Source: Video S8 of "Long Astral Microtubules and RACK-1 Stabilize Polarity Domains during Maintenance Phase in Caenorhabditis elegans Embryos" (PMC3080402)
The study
The authors deplete RACK-1, a scaffolding protein, and other proteins by feeding RNAi, and film one-cell C. elegans embryos to study cortical polarity and microtubules.

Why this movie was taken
It is the rack-1(RNAi) case in a set of movies of control and RNAi embryos, made with a strain that shows polarity proteins and microtubules in the same embryo. GFP-PAR-2 (green, at the cortex) marks the posterior polarity protein; mCherry-PAR-6 (red) marks the anterior one; GFP-TBB-2 (also green) is a tubulin and shows microtubules and centrosomes. PAR-2 and tubulin share one colour, so they are told apart by position. Single panel, one embryo, live spinning disk confocal, single mid-focal plane; anterior left, posterior right. Such movies were recorded from around pseudocleavage through the end of cytokinesis. Frames are stated to be 20 s apart. No clock or scale bar is visible in the frames supplied.

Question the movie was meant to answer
When RACK-1 is depleted, where are PAR-6 and PAR-2 at the cortex over time, and how do the microtubules look over the same period?

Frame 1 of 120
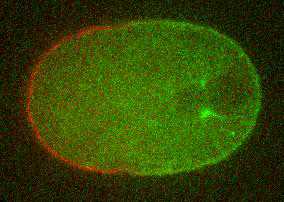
The one-cell worm embryo is preparing for an asymmetric division, and two systems must cooperate. At the cortex, the anterior PAR proteins (PAR-6 with PAR-3 and PKC-3) and the posterior ones (PAR-2 with PAR-1) exclude each other. In wild type, a cue from the sperm centrosomes and anterior-directed actomyosin flow set up these domains. Inside, the centrosomes nucleate microtubules that bring the pronuclei together, then centre and rotate the complex. PAR-dependent cortical pulling later shifts the spindle toward the posterior. Depleting the scaffold RACK-1 asks whether either system depends on it.

Here polarity is already established: PAR-6 lines the anterior cortex and PAR-2 the rest, with little overlap. They meet at about 40% of embryo length from the anterior, so RACK-1 depletion has not blocked symmetry breaking in this embryo, although residual protein could remain. Tubulin marks two separated centrosomes in the posterior half, on the anterior side of a tubulin-poor round area that is probably the sperm pronucleus. A fainter dark patch just anterior to them may be the oocyte pronucleus arriving, which would place the embryo near pronuclear meeting. Only short microtubules are evident at the asters, chiefly one bundle along the presumed sperm pronucleus, but noise and a single focal plane could hide long, thin ones.

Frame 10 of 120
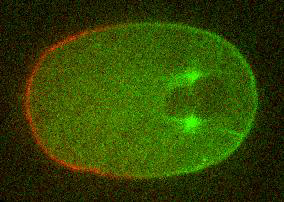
The pronuclei have met, and their complex is starting to leave the posterior. The dark patch suspected earlier now reads as the oocyte pronucleus: within the first 40 s it lies against the larger sperm pronucleus, with only a thin tubulin-rich seam between them. The centrosomes sit at opposite ends of this junction and move apart by about half again over three minutes, perhaps as dynein on the nuclear envelopes draws them around. The pair has advanced only a few percent of embryo length, so centration is just beginning, and its axis is still transverse, with no rotation yet.

Both asters hold more tubulin, consistent with centrosomes maturing toward mitosis, although the upper one partly came into focus. Long microtubules do form: thin fibres appear briefly, one now touching the posterior cortex, so the early impression of only short ones was incomplete.

PAR-6 and PAR-2 keep essentially the same boundary, so polarity is being maintained in this RACK-1-depleted embryo.

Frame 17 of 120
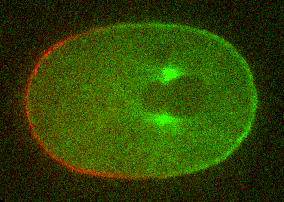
The joined pronuclei are now centrating in earnest. They hold nearly still for the first 80 s, then carry the centrosomes forward about 10% of embryo length in the next minute, from roughly 72% to 62% of the way from the anterior end. In other work on this embryo, dynein pulling along astral microtubules, on cytoplasmic cargo and at the cortex, drives this movement. Similar forces probably act here, so RACK-1 depletion has not prevented centration from getting under way, though few long fibres are resolved.

The centrosomes have stopped separating and stay on opposite sides of the pronuclear junction. Their axis tilts by only about 10° in the latest frame, too little to call rotation. The asters dim and brighten alternately, probably by rocking through the focal plane. The pronuclei still exclude tubulin, so no envelope breakdown is evident.

PAR-6 and PAR-2 stay segregated, but their boundary is not holding still. From nearly level it becomes clearly slanted: PAR-2 gains ground on the upper side, where the boundary moves to about 35% of embryo length, while PAR-6 gains on the lower side, to about 60%. Uneven cortical flow or uneven competition between the domains could do this; a slow roll of the embryo about its long axis could look similar.

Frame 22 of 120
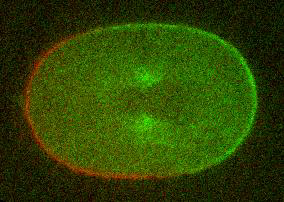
The centrosome-pronuclear complex has almost finished centration: the centrosomes now lie about 54% of the way from the anterior end, up from 62%. The advance is uneven. Most of it, about 6% of embryo length, comes in one 20-s step early on, followed by a slight recoil and smaller advances. Such lurches probably reflect a shifting balance of dynein pulling on the two asters.

The centrosomes keep their spacing. Their axis tilts one way, then the other, and ends transverse, so the earlier tilt was rocking and rotation onto the long axis has yet to occur. In wild type, rotation usually accompanies centration, but it can finish later, so this is not yet a defect.

Both asters look dimmer and more diffuse, and the pronuclei less distinct. The complex has probably shifted in depth, so neither microtubule loss nor envelope breakdown can be inferred.

PAR-6 and PAR-2 remain segregated while the slant keeps growing. PAR-6 advances on the lower side to about 65% of embryo length, against about 35% on the upper side, so the two edges of each domain now differ by nearly a third of the embryo.

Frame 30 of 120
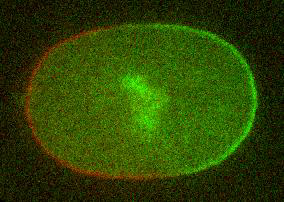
The embryo has probably entered mitosis and begun building its spindle. The tubulin-poor space of the pronuclei starts to fill after about a minute, first on the posterior side while a dark patch persists anteriorly. This suggests that the nuclear envelopes have become permeable, perhaps the sperm pronucleus first, though depth shifts could exaggerate the order. Tubulin between the poles then rises steadily over the last 100 s, probably as microtubules assemble around and capture the chromosomes. The young spindle is bent, bulging posteriorly.

Centration is essentially complete: the spindle's poles lie at about 48% and 54% of embryo length, with little change in spacing. Its axis rocks and ends only about 20° from transverse, no farther than early in the interval. Wild-type embryos usually align around envelope breakdown, so rotation now looks late, but the spindle could still turn.

PAR-6 and PAR-2 remain segregated. Their boundary is most slanted about a minute in, near 37% of embryo length on the upper side and 70% on the lower. PAR-6 then spreads posteriorly on the upper side to about 45%, while the lower edge stays at 65-70%, so the slant begins to shrink.

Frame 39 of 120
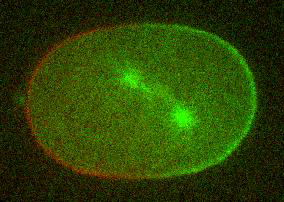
The spindle is finally turning toward the anterior-posterior axis, and it does so by its posterior pole being drawn backward. For about two minutes the young spindle stays bent and mostly transverse while lengthening modestly. Then, within the last 40 s, the posterior pole moves from about 57% to 68% of embryo length, while the anterior one shifts only slightly, to 46%. The axis swings some 30° and the spindle straightens, though it is still roughly 35-40° off the long axis.

In wild type, GPR-1/2 and LIN-5 recruit dynein to the cortex, pulling hardest on the posterior aster. That bias probably explains this lopsided move, so the forces downstream of polarity seem to work here, with alignment delayed rather than lost.

The poles are now about 27% of embryo length apart, up from under 20%, with a thin, weak tubulin bridge between them. This could be late metaphase or anaphase onset; the chromosomes are unlabelled, and levelling into the focal plane could add to the apparent lengthening and aster brightness.

The PAR-6/PAR-2 boundary loses most of its slant over the same three minutes: PAR-2 regains the lower cortex, from about 67% to 57% of embryo length, while PAR-6 advances on the upper side to about 50%. The domains therefore meet almost level near mid-embryo again, without mixing.

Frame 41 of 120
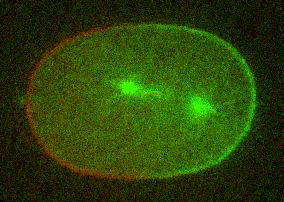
The spindle is lining up with the anterior-posterior axis and shifting posteriorly at once, as expected if cortical pulling on the posterior aster dominates. Its tilt falls from about 37° to 30°, then to 15° in the last 20 s. The posterior pole moves from about 69% to 75% of embryo length while the anterior one barely shifts lengthwise, at about 46%, so the spindle's midpoint reaches about 60%. Both poles also swing sideways toward the long axis, mainly in the second step, so the turn now involves the two asters rather than the posterior one alone.

Pole spacing grows only from about 27% to 30% of embryo length. That is still compatible with a metaphase spindle that is levelling into the focal plane, so anaphase onset cannot be called yet, and the chromosomes are unseen. The tubulin bridge becomes patchy, leaving a short fibre bundle on the anterior pole; the spindle may be thinning as it stretches or tilting out of focus.

PAR-6 and PAR-2 hold their boundary, so the rescue of alignment proceeds with polarity intact.

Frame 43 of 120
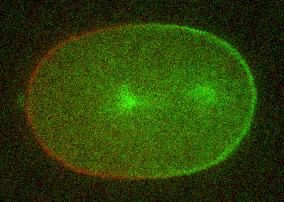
The spindle completes its alignment and swings past the long axis, showing that opposing cortical pulls on its two asters can correct the late rotation. Its tilt falls from about 15° to 9° in the first 20 s, then reaches about 8° the other way. The two poles swing in opposite directions, each by about 6% of embryo length, so the spindle pivots about its middle. This could begin the transverse rocking that wild-type spindles show in anaphase, but a single overshoot cannot establish an oscillation.

Elongation and posterior displacement are slight: pole spacing stays near 32% and the midpoint near 60% of embryo length. The spindle is therefore in late metaphase or only just entering anaphase, and no cleavage furrow has formed.

The posterior aster turns diffuse first, then the anterior one becomes wedge-shaped and dimmer. The asters are probably moving out of the focal plane as the spindle pivots. Disassembly is less likely this early, because in wild type the pericentriolar material first expands after anaphase onset and only then breaks up toward the cortex (PMC5829501). PAR-6 and PAR-2 hold their boundary.

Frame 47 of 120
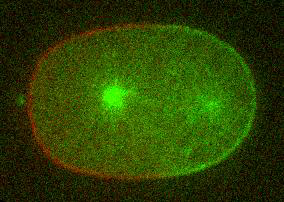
The embryo is now in anaphase B: the spindle elongates quickly, pole spacing rising from about 32% to 42% of embryo length within a minute and then holding. The anterior pole does most of the travelling, from about 47% to 39%, while the posterior pole gains only about 3%. The midpoint therefore stays near 60%, still posterior of centre. Cortical pulling on both asters probably drives the separation.

The spindle also rocks as it lengthens. It first swings farther past the long axis, to about 13°, then flattens, and in the last 20 s reverses its tilt, both poles crossing in opposite directions. This second swing strengthens the case for anaphase rocking, though sampling is coarse.

Both asters fade midway, and the anterior one ends round, compact and strong in tubulin, so focus probably explains much of its flicker. The posterior aster stays small and weak.

PAR-6 and PAR-2 remain separate, but on the upper side their boundary moves slightly posteriorly to about 55%, nearly matching the lower side. PAR-2 looks dimmer there, perhaps partly through bleaching or focus. No furrow is visible.

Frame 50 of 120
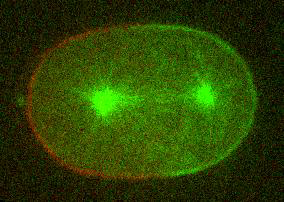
The spindle has nearly stopped lengthening and rocks gently in place, so most of anaphase B elongation is probably over. Pole spacing gains only 2-3% over the minute, from about 42% to 45% of embryo length, while the spindle drifts anteriorly: its poles go from about 39% and 81% to 33% and 78%, leaving its midpoint near 56%, still slightly posterior. The tilt flattens, then reverses by a few degrees as the posterior pole swings sideways in the last 20 s. This third swing is consistent with anaphase rocking, though modest, and suggests that cortical pulling on the posterior aster persists.

The anterior aster widens and sends fibres toward the midzone, where only faint tubulin bridges the poles. The posterior aster becomes compact and strong, so its earlier weakness was probably mostly focus.

PAR-2 brightens on the upper side and its edge reaches anteriorly to about 50% of embryo length, against nearly 60% on the lower, so a small slant remains. PAR-6 and PAR-2 stay separate, and no furrow has formed.

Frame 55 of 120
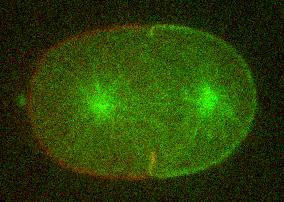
The embryo has begun cytokinesis, placing its furrow midway between the asters and at the PAR-6/PAR-2 boundary. The lower cortex folds inward after a minute, reaching about 16% of embryo width by now, while the upper side forms only a small notch in the last 20 s. One-sided ingression also occurs in wild type. The furrow lies at about 55% of embryo length, so the anterior cell should be slightly larger. In other work, asters and midzone position RhoA-driven actomyosin contraction; the same signals probably act here.

Before the lower fold forms, the boundary loses much of its slant, with PAR-2 moving anteriorly below and posteriorly above, perhaps carried by cortical flow toward the furrow. Both markers overlap in the fold, probably because two apposed membranes are unresolved rather than because polarity has failed.

The spindle barely lengthens, to about 46%. Its asters flicker but end broader and weaker, with fibres radiating, consistent with telophase centrosome disassembly, though focus may contribute.

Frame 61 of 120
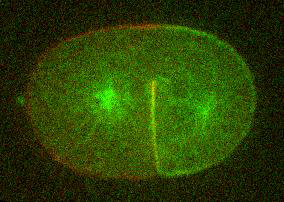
The embryo is cutting itself in two almost entirely from one side. The lower furrow advances from about 16% to 62% of embryo width in two minutes, steadily at first and more slowly in the last 20 s. The upper notch persists briefly, then flattens out. Actomyosin contraction has probably become concentrated in the lower furrow, as happens with one-sided ring closure in wild type. The furrow crosses the line between the asters without stalling, but the faint midzone is not resolved, so its compression cannot be followed, and the two cells are not yet sealed.

The new membrane carries both PAR-6 and PAR-2 along its length, with PAR-6 relatively strong at the tip at times. This fits two unresolved sheets, the future AB side bearing PAR-6 and the P1 side PAR-2. On the uncut upper cortex, PAR-6 roughly doubles beside the future division plane while it fades farther anteriorly. Cortical flow toward the division plane probably gathers it there, stopping sharply at the PAR-2 edge.

Elongation is over: the asters draw slightly closer, to about 41% of embryo length. The posterior one shifts toward the lower side, becoming narrow, stretched and weaker, consistent with centrosome disassembly under cortical pulling, while the anterior one stays rounder.

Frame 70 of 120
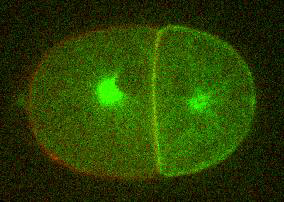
The embryo has divided into a larger AB and a smaller P1. The lower furrow keeps advancing, and within 80 s a short PAR-6-rich fold grows from the upper cortex to meet it. The partition spans this plane by 120 s, at about 55% of embryo length. Faint tubulin flanking the tip just before closure may be midzone microtubules gathered there; abscission cannot be judged. The partition then bows slightly into AB, perhaps from unequal cortical tension.

AB's nucleus is probably re-forming: a round tubulin-poor area appears posterior to its aster and indents it. P1's nucleus is less clear. The AB aster becomes much denser, and P1's compact and finally ring-like, so their earlier weakening was not simple disassembly; focus probably contributed.

PAR-2 outlines P1 and PAR-6 AB's outer cortex. The partition's upper part, first PAR-6-rich, later shows relatively more PAR-2, probably as P1's side is populated. Polarity has therefore been partitioned between the daughters despite RACK-1 depletion.

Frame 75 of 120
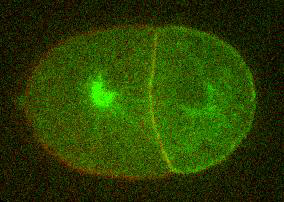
Both daughters are setting up their next spindles, with P1's centrosomes the first to be seen separating. Its tubulin ring resolves within 20-40 s into two foci, about 10% of embryo length apart, and they change little afterward. They end as weak, diffuse patches flanking a tubulin-poor area on their anterior side, probably P1's re-formed nucleus. The earlier ring was therefore probably a splitting centrosome pair. In other work, dynein on the nuclear envelope helps draw such pairs apart. AB's aster elongates against its nucleus and ends two-lobed, probably an unresolved pair, with short fibres along the nuclear edge. P1's apparent lead may reflect AB's denser aster or its orientation.

The partition bows further into AB while its lower end slides posteriorly, from about 58% to 63% of embryo length; the upper end barely moves. The cells are probably adjusting their contact under unequal cortical tension.

PAR-6 still lines AB and PAR-2 P1, though PAR-2 dims, perhaps through bleaching.

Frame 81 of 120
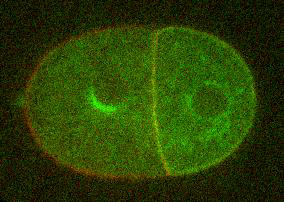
Both daughters are in interphase or early prophase: their re-formed nuclei are now clear, with tubulin excluded and collecting along their edges. AB's two-lobed aster thins into a crescent along the anterior-lower side of its nucleus. It dims over the first minute, then lengthens in the last 40 s to about 15% of embryo length. A centrosome pair may be separating along the envelope under dynein pull, with microtubules between, but two foci are not resolved and focus could alter the shape.

P1's two foci fade within about 40 s, leaving a weak tubulin rim and scattered patches, so its centrosomes have probably left the focal plane. Its apparent lead in separation therefore cannot be followed. The nucleus shifts posteriorly by several percent of embryo length, perhaps drawn by its microtubules.

The partition's bow into AB relaxes and its lower end shifts back and forth, so the earlier slide was not a lasting trend. PAR-6 still marks AB's outer cortex, but it is also rising weakly all around P1, where PAR-2 is dimmer than just after division. P1 may be losing its inherited PAR-2-only state before it polarizes anew.

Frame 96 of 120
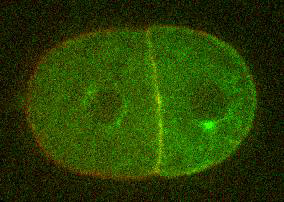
Both daughters remain in interphase or prophase with their nuclei still closed, since both nuclei exclude tubulin after five more minutes. AB's tubulin crescent stays dense for about 100 s, then thins and spreads around the nucleus. It ends as two weak arcs on opposite sides, anterior-upper and posterior-lower. The centrosome pair has probably moved apart along the envelope, leaving microtubules beside it, but no foci are resolved and they may lie out of focus.

P1's nuclear outline shrinks and fades, then returns larger, with one strong tubulin focus on its lower edge. This is probably a centrosome returning to the focal plane, supporting the idea that P1's pair had drifted out of view; its partner is unseen.

The partition reverses its bow, now bulging slightly into P1. Its lower end shifts anteriorly within a minute, and its upper end follows more slowly. AB's cortical tension may have risen relative to P1's.

PAR-6 becomes as strong on P1's upper and lower flanks as on AB's outer cortex, and it starts to thin at P1's posterior pole. PAR-2 is faint on P1, clearest on the lower flank and on the partition. P1 has therefore reloaded PAR-6 over most of its cortex and is probably only beginning to sort its domains again.

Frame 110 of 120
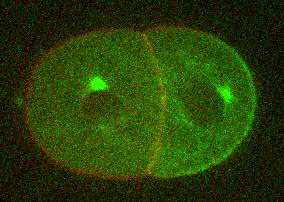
Both daughters are orienting their next spindles, and they choose different axes. P1's visible centrosome slides along the nuclear edge from the lower side to the anterior-lower side over about three minutes. It then fades as a strong focus appears posterior-upper, so the pair spans the nucleus within about 30° of the long axis. This is probably the centrosome-nucleus rotation that wild-type P1 drives by dynein pulling at the cortex. In AB, tubulin changes from oblique arcs to a strong upper focus and a weak lower one, a nearly transverse axis as in wild type. The sudden focal brightening probably mixes centrosome maturation with focus. Both nuclei still exclude tubulin.

P1 is repolarizing. PAR-6 clears from its posterior pole and fades on the lower flank while persisting on the anterior-upper cortex, and PAR-2 strengthens again at the posterior and lower cortex, where it still reaches the partition. PAR-2 meanwhile weakens on the partition itself. The newly sorted domains are lopsided, with PAR-6 extending farther back on the upper side. The partition bulges further into P1, suggesting that unequal cortical tension persists.

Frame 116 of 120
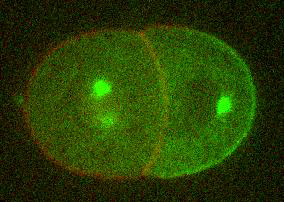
AB has probably entered mitosis ahead of P1. Its nucleus excludes tubulin for about a minute, then fills over the next 20-40 s, suggesting that the nuclear envelope has become permeable. The upper centrosome, first flattened against the nucleus, becomes round, and the lower one strengthens abruptly in the last 20 s. The poles draw together from about 19% to 14% of embryo length, with tubulin between them, so a nearly transverse spindle is probably assembling. Focus may exaggerate the lower pole's brightening.

P1's nucleus still excludes tubulin as strongly as before. In wild type, AB leads by about two minutes, under PAR control (PMC7859328), so this order suggests that the daughters still differ functionally after RACK-1 depletion.

P1's posterior centrosome slides onto the long axis, consistent with rotation finishing, but its anterior partner fades from view, so the axis cannot be confirmed.

PAR-2 stays weak on the partition, leaving mainly PAR-6, and keeps strengthening at P1's posterior and lower cortex, consistent with continued repolarization.

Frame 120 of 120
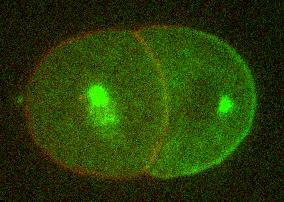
AB is assembling its mitotic spindle, while P1 still lags behind it. Tubulin keeps accumulating in the gap between AB's poles at every step, strengthening the case that its nuclear envelope has opened and microtubules are gathering around the unlabelled chromosomes. The poles draw from about 14% to 11% of embryo length apart, and their axis tilts from roughly 10° to 25° off transverse. The upper pole enlarges but the lower stays diffuse, so the spindle may be tilting in depth, which would exaggerate the shortening. No anaphase elongation follows before the movie ends.

P1's nucleus excludes tubulin to the end, at an unchanged level, so its envelope is still closed and AB leads by at least 100 s. Its posterior centrosome stays near the long axis, and its partner remains unseen.

PAR-6 lines AB and P1's anterior-upper cortex, with PAR-2 at P1's posterior and lower cortex. In this RACK-1-depleted embryo, then, the PAR domains stayed separate, were partitioned and formed anew in P1. The clearest departures from wild-type expectation were late spindle alignment and a PAR boundary that became strongly slanted before mitosis.

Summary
A C. elegans zygote divides unequally by keeping anterior PAR-6 and posterior PAR-2 apart at the cortex while microtubules and cortical pulling position the spindle. At 0 min this RACK-1-depleted embryo was already polarized, with its pronuclei about to meet. The joined pronuclei centrated by about 7 min without rotating, while the PAR boundary became strongly slanted. Mitosis probably began near 8-9 min. The spindle stayed mostly transverse until about 12 min, when its posterior pole was drawn backward. It reached the long axis by about 14 min, elongated mainly over the next minute and rocked slightly. A mainly one-sided furrow began around 17-18 min and cut the plane by about 22 min, leaving a larger AB, lined by PAR-6, and a smaller P1, lined by PAR-2. Nuclei re-formed and centrosomes separated. P1 regained PAR-6 over most of its cortex by about 30 min, then sorted it anteriorly with PAR-2 posterior. AB entered mitosis near 38 min, P1 not before the end. Times assume 20 s per frame.

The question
The movie answers this partly. PAR-6 stayed anterior and PAR-2 posterior in the one-cell embryo, without lasting intermixing, but their boundary was unstable. Roughly level at 40-50% of embryo length at first, it slanted to about 37% on the upper side and 70% on the lower near frame 25, then levelled to about 55% before cytokinesis. In the matching control film the two sides differ by only about 10% over the same stages, and the boundary also ends near 55%. A roll of the embryo could contribute to the slant. Centrosomes nucleated asters and a functional spindle, but the asters and spindle covered well under half the control's bright area through most of mitosis, alignment was later, and the spindle reached about 46% of embryo length against 53%. Pronuclear meeting to furrow took about 17 min against 12-13 min, if both films share the 20-s interval. One embryo each, focus, saturation in the control and unmeasured depletion limit these contrasts, and astral microtubule length remains unresolved.

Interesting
1. The spindle aligned only just before anaphase, chiefly because its posterior pole was pulled back (frames 30-43), whereas the control aligned around envelope breakdown. Weak astral contact or reduced dynein force could delay rotation: dynactin mutants and GPR-1/2 depletion also impair rotation, and the dynactin mutants recover by anaphase onset (PMC5552355). The delay is clear; RACK-1 as its cause is uncertain. Score rotation in many control and depleted embryos, with a histone marker.

2. The PAR boundary slanted while the pronuclei centrated without rotating, then levelled as the spindle formed and turned (frames 10-39). Uneven cortical flow or domain competition might cause it, but rolling is not excluded. Image whole embryos in three dimensions, with myosin and a fixed surface landmark.

3. The AB-P1 partition bowed into AB, then reversed into P1 before AB's nucleus opened (frames 70-110). AB's tension may have risen relative to P1's. The reversal is clear, its cause speculative. Laser-cut each cortex, and compare controls and embryos with equalized daughters.

